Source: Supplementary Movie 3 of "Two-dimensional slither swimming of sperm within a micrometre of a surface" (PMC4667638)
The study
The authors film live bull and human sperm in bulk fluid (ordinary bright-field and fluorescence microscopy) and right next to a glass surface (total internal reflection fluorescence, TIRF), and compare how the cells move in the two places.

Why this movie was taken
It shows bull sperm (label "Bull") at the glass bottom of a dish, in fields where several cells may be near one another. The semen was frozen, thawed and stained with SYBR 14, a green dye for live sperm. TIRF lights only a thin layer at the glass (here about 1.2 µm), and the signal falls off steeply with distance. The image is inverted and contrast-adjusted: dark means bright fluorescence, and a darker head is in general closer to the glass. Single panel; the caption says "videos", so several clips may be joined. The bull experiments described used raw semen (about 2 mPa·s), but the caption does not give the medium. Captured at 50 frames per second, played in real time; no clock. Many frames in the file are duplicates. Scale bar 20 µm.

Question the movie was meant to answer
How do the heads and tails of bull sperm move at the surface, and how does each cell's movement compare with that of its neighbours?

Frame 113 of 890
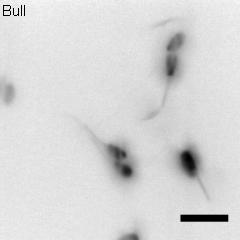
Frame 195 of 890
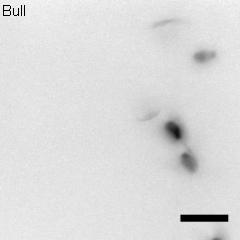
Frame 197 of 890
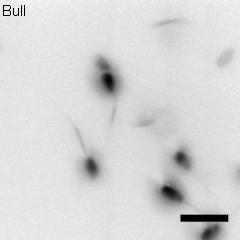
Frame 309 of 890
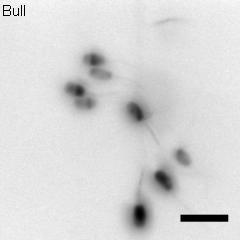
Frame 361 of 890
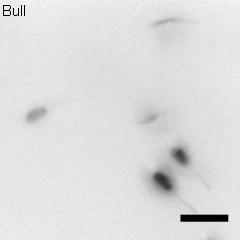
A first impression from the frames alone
Curving paths seem to turn the same way (counterclockwise in the image), although flat swimming should allow either hand. Seen: the first file in clip 1 turns from up-right to up (51-127). The clip 1 pair turns from down-right toward right (77-153). The clip 3 pair turns from leftward to downward (381-475). The clip 3 file turns from downward toward right (457-519). The banded head in clip 4 turns from left to down-left (521-559). A pale cell in clip 5 turns from left to down (751-838). All of these are counterclockwise. Known: sperm near walls often circle with a biased hand, which is usually linked to a three-dimensional or rolling beat. Inference: a planar, asymmetric beat that does not roll should turn left or right depending on which face of the flat head meets the glass. A single hand would mean that one face is preferred or that an out-of-plane beat remains. The earlier notes do not consider turning direction.

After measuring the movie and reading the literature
Bull sperm on glass mostly curve counterclockwise
In two films, 45 of 61 tracked paths of bull sperm at the glass bent counterclockwise, while human sperm leaned the other way (20 of 61), which is what the paper itself reports and plots.

Bull sperm at the glass tend to curve one way, and the authors already say so. What cannot be tested here comes first: the movie carries no marker of which face of the head meets the glass and shows only one wall, so the cause stays open.

The first reader noticed several cells and pairs turning counterclockwise. I tracked heads through all five clips and fitted smooth curves, so that yaw averaged out. Of 37 usable tracks, 24 bent counterclockwise and 13 clockwise. Among bends over 15 degrees, 19 were counterclockwise and 5 clockwise. The excess lies in the first four clips; crowded clip 5 shows no clear bias. When cells travelling together count once, 20 of 29 groups turn counterclockwise, which is short of significance for this movie alone (p = 0.06). An early, poor tracker showed no bias at all. The final share stays between 55 and 67% over nine filter settings. A mirrored copy reverses exactly, and debris moves only 0.8 to 2 micrometres in the three clips measured.

Most of the reader's examples hold. The banded clip 4 head does turn as described, but one member of the clip 3 pair bends the other way and the pale clip 5 cell swings back. A majority is likely; a single hand is wrong.

The paper's other movies strengthen the case. In the bull TIRF panel of Movie 1, 21 of 24 tracks were counterclockwise. Over both bull movies, 45 of 61 tracks, or 36 of 47 groups, were counterclockwise; in the human movies only 20 of 61 tracks, or 14 of 50 groups. Human sperm at 20 and 100 mPa·s showed no significant bias alone. A species difference under like imaging points to biology rather than optics.

The source paper devotes a section and Fig. 4a to this: more than 74% of 170 bull sperm counterclockwise seen from below, human sperm clockwise. It credits the sense of rotation of the flagellar wave and unequal bending. The other figures and the supplement do not change that.

The reader's idea that one head face prefers the glass, or that some out-of-plane beat survives, is reasonable but untested. In mouse, right cheek down circles counterclockwise and left cheek down clockwise (PMC4354980). Bull sperm trapped around pillars are 85% counterclockwise, and rolling over can reverse them (PMC13187331).

Verdict: a known, imperfect bias, reported and plotted in the source paper, with nothing new in the observation.

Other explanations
1) Chance or picked examples: about 10% for this movie alone (20/29 groups, p = 0.06), about 1% for both bull movies together (36/47, p = 0.0003). 'All CCW' is refuted (13 of 37 CW).
2) Stage drift or flow: about 3%. Debris moves 0.8-2 µm per clip where measured (clips 1, 2, 4) and cells cross in many directions. Clips 3 and 5 not measured.
3) Tracker or display handedness: about 2%. Mirror test inverts exactly; human cells lean the other way.
4) Neighbour steering and pairs counted twice: inflates n; grouping lowers significance in this movie but leaves the pooled result.
5) Preferred head face versus residual out-of-plane beat: both sit inside the best explanation and cannot be separated here.

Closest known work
PMC4667638 (source, opened): the same finding, species and assay with n = 170, plus the human reversal. Nothing is left as new in the observation.
PMC4354980 (opened, passages): mouse sperm that do not roll circle CCW right cheek down and CW left cheek down, over 50 cells. This is the reader's head-face idea in another species; untested for bull here.
PMC13187331 (opened, passages): bull sperm trapped around pillars, 85 ± 11% CCW in 1% polyacrylamide; rolling reverses hand. Different medium and geometry.
PMC8387022 (opened, passages): bovine sperm; infrequent rolling switches CW and CCW.
PMC4031982 (opened, passages): human and bull beat chirality gives one-sided transverse drift in flow.
PMC10729817 (title and opening only): conserved direction of human head rotation.

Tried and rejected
First tracker (9-frame average): fragmented, yaw-contaminated, no bias, 17 CCW and 16 CW. Second: missed pale cells, 20 of 32 CCW. Final two-scale tracker still swaps identities in clip 5. Automatic choice of static objects for drift picked moving cells and was replaced by hand-named debris. Stricter residual limits give 12 of 21 or 10 of 18 CCW in this movie.

